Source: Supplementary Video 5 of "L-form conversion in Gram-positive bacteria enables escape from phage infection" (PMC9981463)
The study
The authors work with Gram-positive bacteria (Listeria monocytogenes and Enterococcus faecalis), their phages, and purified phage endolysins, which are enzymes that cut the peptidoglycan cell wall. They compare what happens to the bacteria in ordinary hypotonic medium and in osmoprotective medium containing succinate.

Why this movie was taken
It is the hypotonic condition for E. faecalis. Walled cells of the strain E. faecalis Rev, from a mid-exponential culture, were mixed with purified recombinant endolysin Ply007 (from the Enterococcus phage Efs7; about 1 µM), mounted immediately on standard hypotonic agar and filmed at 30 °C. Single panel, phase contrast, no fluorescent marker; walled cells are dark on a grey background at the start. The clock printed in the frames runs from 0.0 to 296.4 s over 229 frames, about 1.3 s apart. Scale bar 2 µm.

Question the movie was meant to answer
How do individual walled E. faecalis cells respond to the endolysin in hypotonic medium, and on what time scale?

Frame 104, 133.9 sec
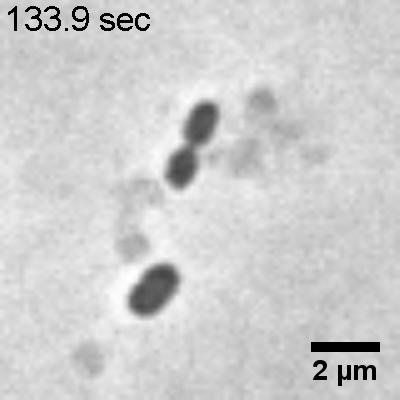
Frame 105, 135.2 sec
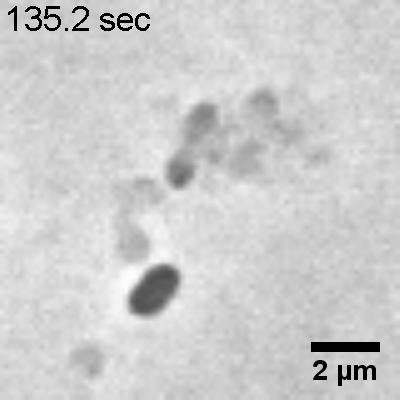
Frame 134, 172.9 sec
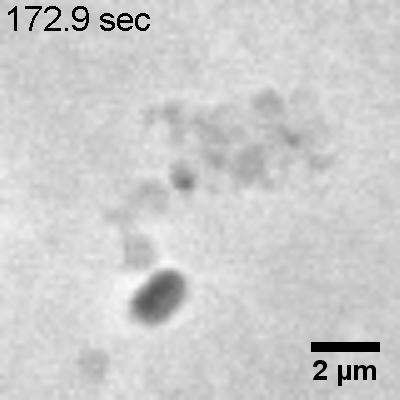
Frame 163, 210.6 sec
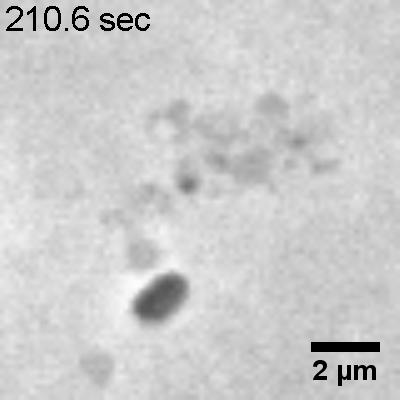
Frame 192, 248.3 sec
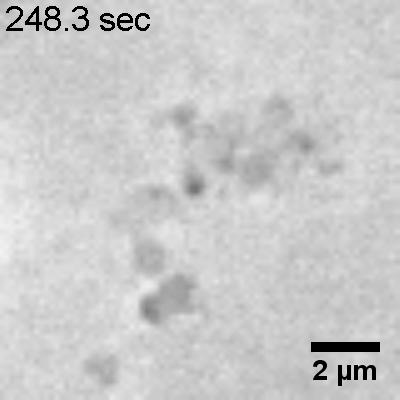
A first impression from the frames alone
Residual dense material tends to stay at the pole away from the division site. Seen: the first cell's sister leaves a small round remnant toward its outer pole, the burst pair first empties at the facing ends and one sister keeps a compact outer-pole spot, and the last cell keeps a spot at one outer pole. The lower leaking sister also keeps the denser body on its outer side. Exceptions are the rounded cell and the upper leaking sister. Inference: breaches open preferentially at or near septal wall, so outflow clears that end, and the older polar wall may resist longer. Alternatively, polar nucleoid or aggregates are simply too large to leave.

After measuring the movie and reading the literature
Burst enterococci sometimes keep a dense polar spot
When a cell-wall-cutting enzyme bursts these paired bacteria, the end next to the division site often empties first, but a lasting dense spot at the far end is clear in only two of eight cell halves, too few to say where the wall broke.

The breach itself was not resolved in any of five lysis events, and no wall-age, DNA or membrane label exists. Why material stays is therefore untested.

Enterococcus faecalis grows as egg-shaped cells joined in pairs. If an added endolysin opened the wall at the division site, facing ends should empty first and outer poles last. I aligned each two-cell unit on its long axis and followed the dark material.

Part of the pattern is real. A clear outward shift (0.13-0.15 of a half-cell length) occurs in 3 of 8 halves: the lower sister of the jointly burst pair, the lower leaking sister and the lower-left half of the last cell. Two of these keep a compact spot to the end. In the joint pair, one frame of lysis removed 62-64% of the signal in the facing halves and 12% at the lower outer pole. The leaking pair and the first cell's sister also lost most at the septal end.

It is not a rule. Three halves shift weakly. The upper joint sister hardly shifts and loses 58% at its outer pole. The rounded cell runs the other way: it lost 89% at its outer end against 56% at its septal end. Six of eight outward gives p = 0.14, halves of a unit are not independent, and all three clear residues lie at the lower or lower-left end, as a common flow would give. Halo loss makes weak remnants unreliable.

Where did contents leave? Displaced material appeared at a flank or septal end in 4 of 4 scored events and at an outer pole in none, though up to 1.3 s late. The last cell emptied evenly and leaked from a flank about two thirds of the way to one pole, not at the septum. Residue lay clearly opposite the plume in only 2 of 4 events. In osmoprotective medium, the two blebs I measured left from daughter flanks, and two ghosting cells kept no polar spot.

The paper prints this movie in Fig. 3i and mentions only sudden rupture. By cryoET it reports polar lesions for Ply006 in Listeria and no site specificity for Ply007 (Fig. 4). The nearest outside paper shows another E. faecalis lysin's binding domain at midcell and both poles; it makes uneven attack plausible but does not protect poles.

My reading: modest, inconsistent asymmetric emptying. A flank or septal-end breach with bulk left behind is the leading guess (about 35%); the septum-specific version is about 20%; trapped nucleoid or aggregate, and chance or optics, remain open.

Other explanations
1. Septal or near-septal breach with a longer-lasting old polar wall (the reader's view): about 20%. For: septal-first loss in the leaking pair (both sisters), the lower joint sister and the first cell's sister. Against: the last cell loses density uniformly and leaks off-septum; the upper joint sister loses 0.58 at its outer pole; the rounded cell lost most at its outer end (0.89 against 0.56); the 2 measured Video 6 blebs are on flanks; the authors report no site specificity for Ply007. No wall-age marker.
2. Nucleoid, aggregate or membrane too large to leave, lying in one pole by chance: about 25%. For: only one daughter of a unit keeps a compact spot, and it persists to f229. Against: does not by itself explain septal-first loss. Untestable without dyes.
3. Chance, common flow or tilt, halo optics: about 20%. The three clear residues all lie at the lower or lower-left end of their unit (3 of 3, 1 in 4 by chance), as one common direction would give; the first cell's sister, weak and upper, is the exception. 6 of 8 outward halves gives one-sided p = 0.14, and halves of one unit are not independent.

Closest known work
Nearest: PMC9981463 (source; passages and figures opened), same movie. It addresses lesion site, stating none preferred for Ply007, and does not score remnants.
Nearest outside: PMC5579260 (opened passages). The binding domain of E. faecalis lysin LysEF-P10 fused to GFP 'locates mainly at the midcell and two poles'. Same species and enzyme class, uneven attack; different enzyme, no lysis remnants scored. Its polar binding argues against simply protected poles.
PMC10113225 (opened passages): the E. faecalis autolysin AtlA sits at the septum and also poles; endogenous enzyme, not a lysin burst.
PMC7098653 (opened by keyword): LysIME-EF1; wall binding by FACS, no hits for septum or pole.
PMC9216600 (opened, keywords gave no match; abstract only): capsule shields the pneumococcal septum from LytA.
PMC5589764 (abstract only): endolysin holes and membrane protrusion in Bacillus, no polar remnant.
PMC3565739 (abstract only): critical wall-hole size, no location.
Left as new: only the description of unequal emptying along the cell axis, with 2 of 8 halves keeping a polar spot, in one movie.

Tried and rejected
- Refocus or splice artefact: jumps lie at f29-32, before the window.
- Drift: corrected with the debris spot.
- Fixed windows for the upper leaking sister after f76: rejected, a neighbour enters the window.
- Statistical support: 6 of 8 halves gives one-sided p = 0.14; not significant.
- Video 3 as a comparison: resolution too low.
- Literature searches for septal lysis or polar residue after lysin gave no direct report.

